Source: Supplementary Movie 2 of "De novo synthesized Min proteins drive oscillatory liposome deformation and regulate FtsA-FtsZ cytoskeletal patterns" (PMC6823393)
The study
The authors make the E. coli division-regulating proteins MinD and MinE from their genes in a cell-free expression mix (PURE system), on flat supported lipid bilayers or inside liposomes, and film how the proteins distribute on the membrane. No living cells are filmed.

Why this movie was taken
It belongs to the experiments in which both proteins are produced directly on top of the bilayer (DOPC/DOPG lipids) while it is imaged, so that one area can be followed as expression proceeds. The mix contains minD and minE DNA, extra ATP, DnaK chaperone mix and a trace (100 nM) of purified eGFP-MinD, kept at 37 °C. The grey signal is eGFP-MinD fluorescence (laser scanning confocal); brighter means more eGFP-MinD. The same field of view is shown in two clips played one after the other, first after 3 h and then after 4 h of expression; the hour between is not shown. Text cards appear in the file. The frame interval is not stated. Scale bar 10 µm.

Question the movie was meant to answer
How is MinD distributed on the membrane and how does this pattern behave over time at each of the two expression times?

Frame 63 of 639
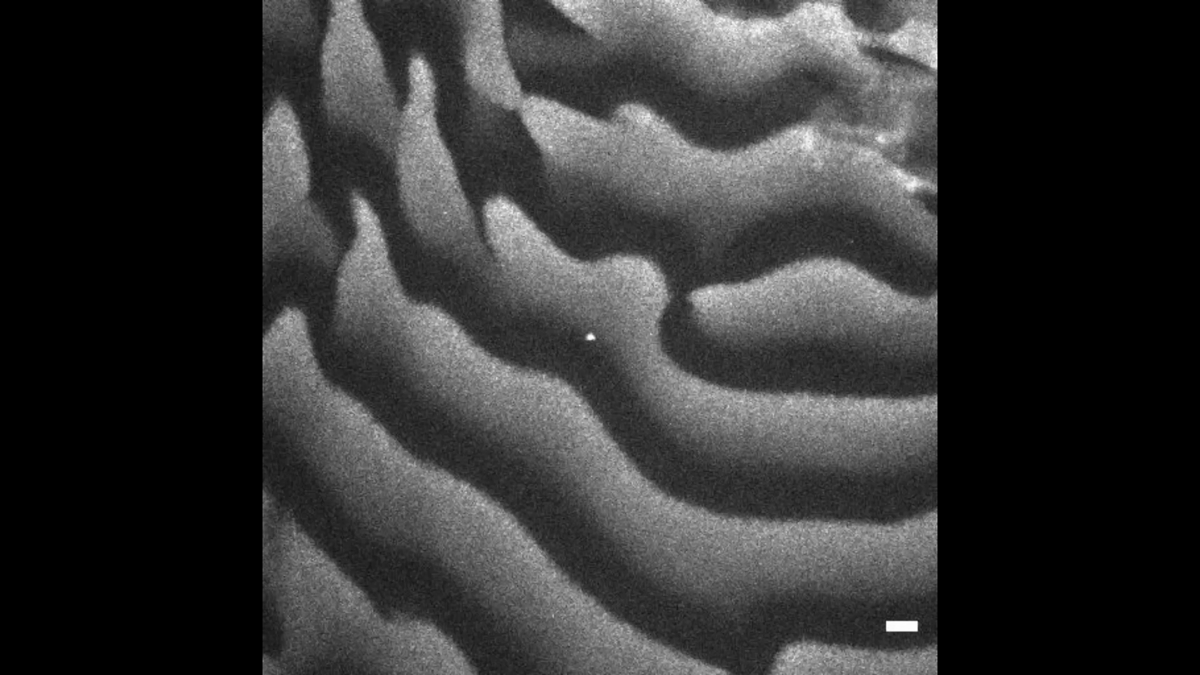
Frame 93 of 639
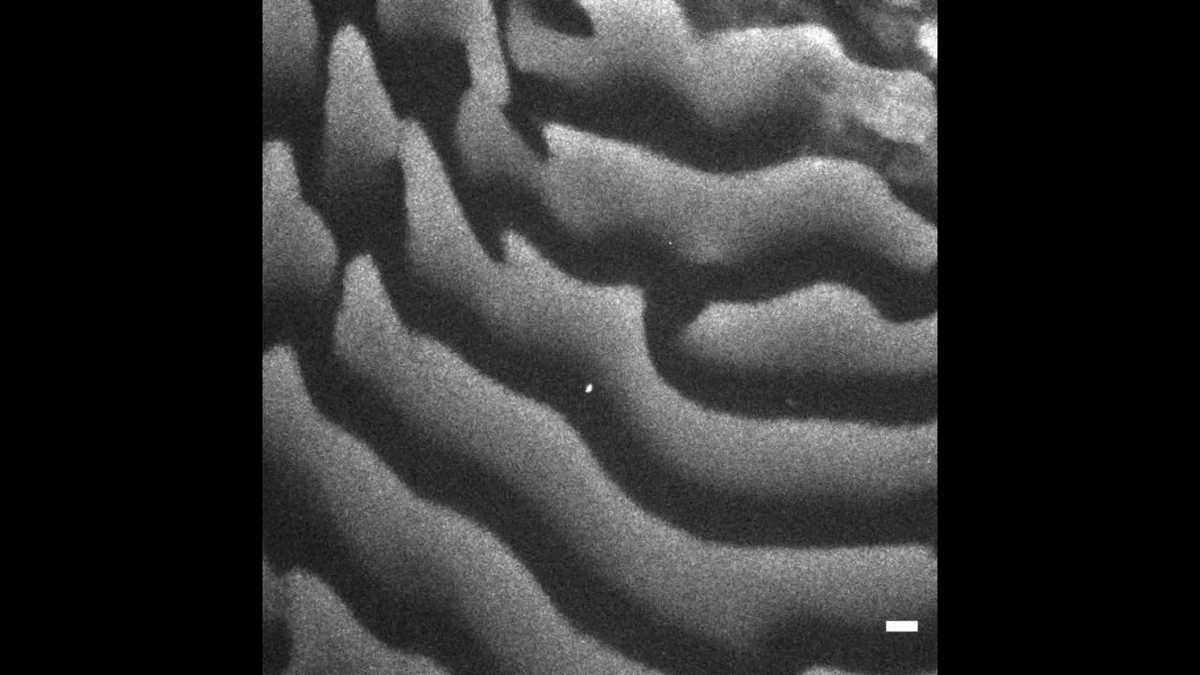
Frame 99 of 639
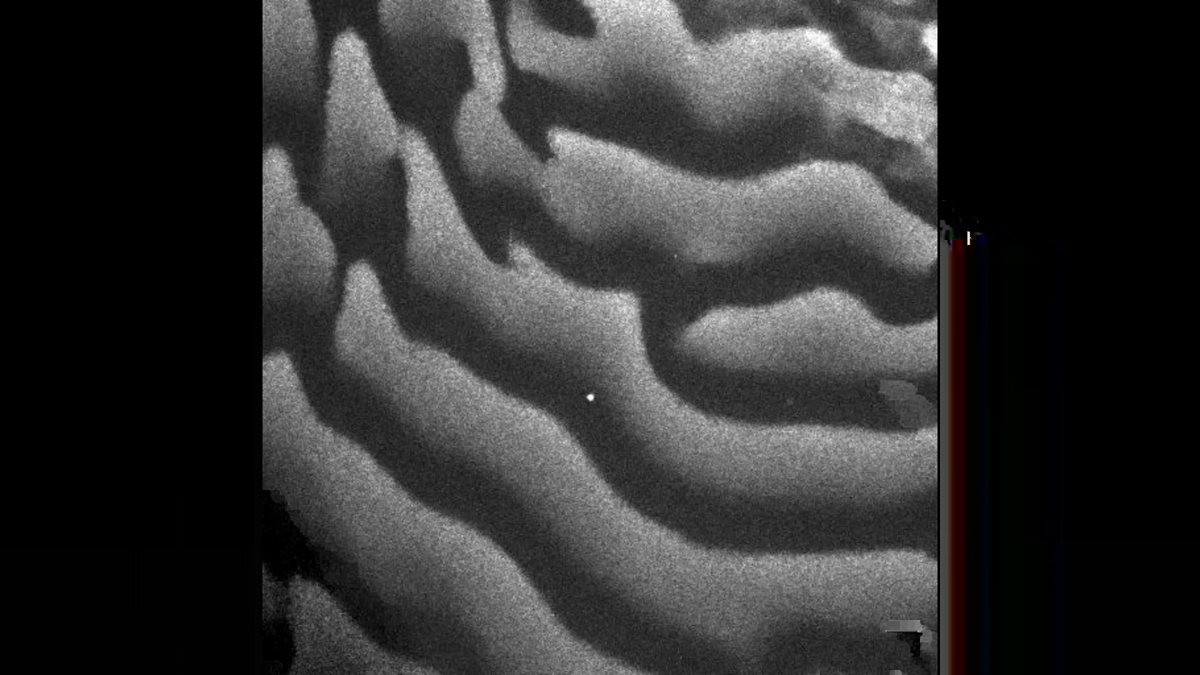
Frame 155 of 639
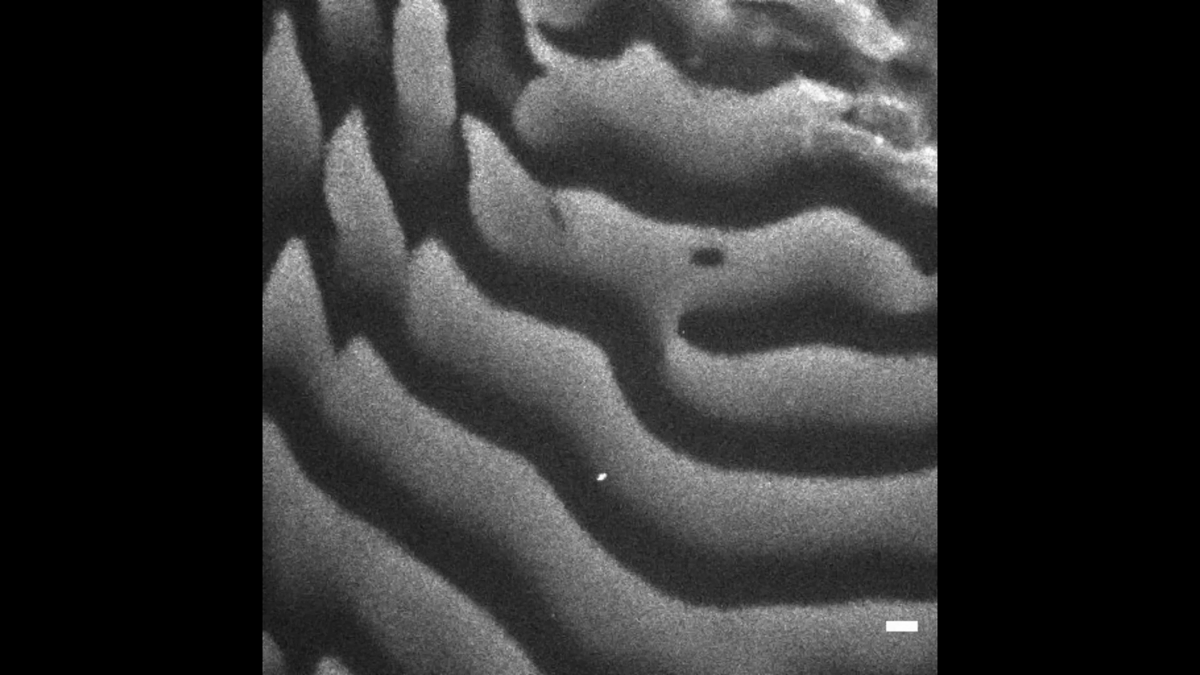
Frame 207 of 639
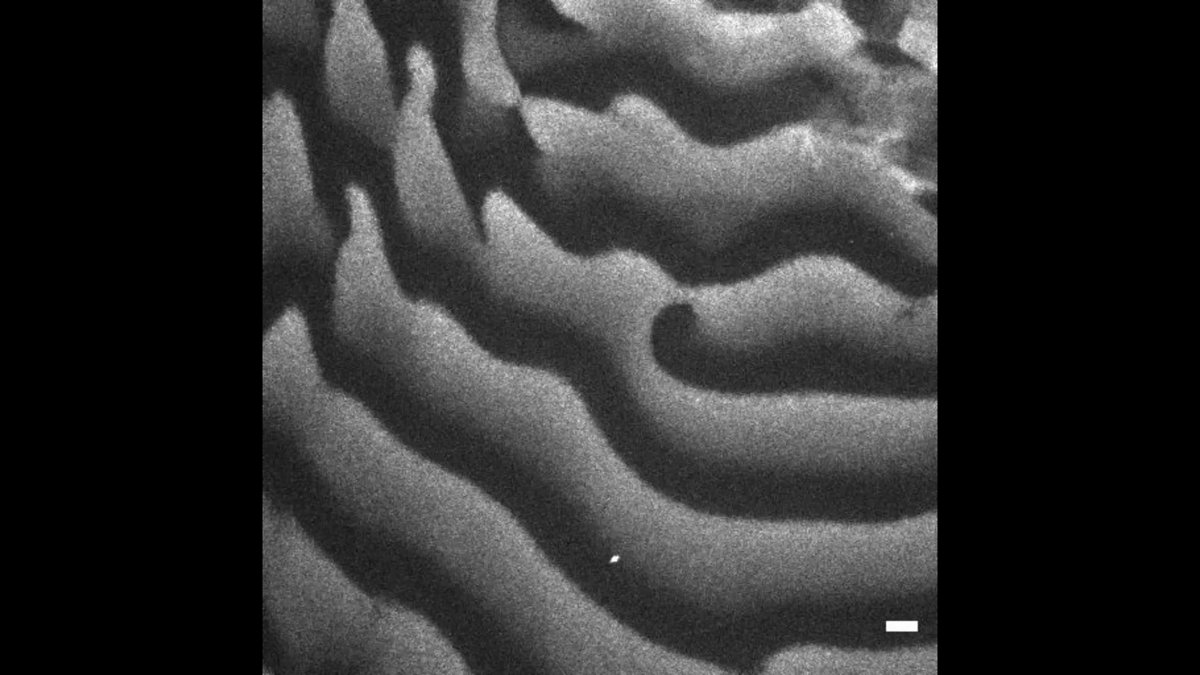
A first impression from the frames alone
The MinD-poor border lines at 4 h run along the old direction of travel, as if wavefronts broke up sideways into out-of-step columns. Seen: 3 h bands lie across their direction of travel, apart from fingers at the upper left that already alternate side by side. At 4 h much of the left and lower field consists of columns elongated along that old direction. Each still progresses along its length, while neighbours are out of step across borders that hardly move. Inference: the switch may be a transverse instability, in which each front is cut into laterally alternating segments while travel lengthwise survives. The result would be a mixed travelling-standing mode with memory of the old wave direction, not a fresh pattern.

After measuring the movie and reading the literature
Standing Min columns resemble two crossing waves
In one filmed membrane area, the Min protein bands have by four hours become side-by-side lanes that flash alternately while waves still run along them, and in the lower left all five measured lane borders lie 34 to 69 degrees off the wave direction recorded there an hour earlier.

Three tests that would settle the cause could not be run: the hour between clips was not filmed, there is only one transition, and no model was simulated. What follows is a description of one field.

The first reader saw something real but gave it the wrong axis. By 4 h the Min bands in the left and lower field have become columns. Fitting one oscillation per pixel (92% of variance) shows borders where oscillation almost vanishes and across which phase jumps by about 162 degrees, so neighbouring columns flash alternately. Borders shift by about 1 um per cycle. In the lower left, 95% of spectral power still moves forward along the columns; in the upper right it is 57%, close to standing. The authors' label 'standing' is therefore incomplete for the lower left.

These columns do not follow the wave direction recorded there at 3 h. All five measured lower-left borders differ from it by 34-69 degrees, while a synthetic front split symmetrically gives zero. They match only the coarse downward sense of travel.

A two-wave description fits the lane region. At 4 h the lower left holds two nearly equal waves, at 149 and 9 degrees and about 44 um, whose bisector is the column axis. Two crossing waves also describe the lower-middle and upper-left windows, but the upper right holds nearly opposed waves. At 3 h only the upper left, which already had lanes, held a second wave. The unbroken 3 h lower-left fronts carry a repeatable ripple striped at 69-72 degrees with 27-30 um spacing, near the final 77 degrees and 25 um.

That suggests lane axis was inherited from existing lanes and ripple, but this is inference and several measurements do not help it. Lane tips did not advance at 3 h; earlier borders do not predict later positions; amplitude texture at 3 h has a different axis; and one of four 3 h lanes points elsewhere. The lower-left wave nearest the old one turned by 28 degrees. Fronts may have turned and then broken, as Fig. 2d shows orientation changing between 2.5 and 3 h. Flow or damage was not measured. Purified-protein patches in Movie 3 have no common axis.

The paper names the transition and prints this field, and in its other field bands persist at 4 h; it does not analyse lane phase, axis or wave components in the passages read. Coexisting, interconverting Min waves are known, and the flow-cell paper was unavailable. Continuous filming from 3 to 4 h, tracking the second wave's power, would decide.

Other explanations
1. Symmetric transverse break-up about the recorded local direction (first reader). For: lateral cutting with retained forward travel; lower-right 3 h travel was near 90 deg. Against: 5 of 5 borders 34-69 deg off, with a control that returns 0. Likelihood 0.1.

2. Fronts turned during the unseen hour and then broke along their new direction. For: Fig. 2d shows front orientation changing between 2.5 and 3 h, and the nearest lower-left wave turned by 28 deg. Against: the 3 h ripple is already near the lane axis. Not excluded; 0.3.

3. Fresh pattern with chance axis. For: n = 1 transition; upper right mixed (R 0.26); Movie 3 patches have no axis; 3 h borders do not predict positions. Against: strong lower-left order (R 0.91) and the matching 3 h ripple. 0.13.

4. Bilayer damage or flow sets the axis. For: damaged patch at upper right and a downward-drifting speck at 3 h. No flow measurement made; not excluded as the source of the axis; it could act with any of the above.

5. Compression or splicing artefact. Against: damaged frames excluded; both cycles give the same borders and peaks. Below 0.02.

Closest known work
Nearest opened: PMC8175580, in which models and microchambers show travelling and standing patterns that coexist and convert into one another, with hysteresis. Same: mixed modes in one area. Differs: chamber height is varied, standing patterns are chaotic; no aligned lanes in passages read.
PMC8155659 (opened): a high-affinity MinD mutant gives standing waves on flat membranes and a travelling-to-standing transition with MinD dose. Differs: mutant protein; no lane axis in passages read.
PMC9177070 (opened): mode choice set by MinD binding balance and MinE level in droplets. Differs: closed droplets.
PMC6823393 (source, opened): same transition named; lanes not described.
PMC5473585 (opened): MinE mutants change wave scale; no such transition in passages read.
PMC9262947, PMC5217063, PMC12263437: search results only.
PMC4801307 (flow cell): not available; a possible unread precedent.
Left as new: in one field, the measured two-wave make-up of antiphase lanes and their axis relative to the earlier waves and ripple.

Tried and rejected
Lane-tip growth within the 3 h clip: none consistent. Persistence of individual borders from 3 to 4 h: no better than chance. 3 h amplitude texture as a map of later borders: repeats between cycles (0.67) but correlates -0.09 with 4 h amplitude, and its axis (43-53 deg mean) misses the lanes. Movie 3 standing clip as a repeat: no axis, period poorly resolved. Speeds in um/s: not computed, frame interval unstated.

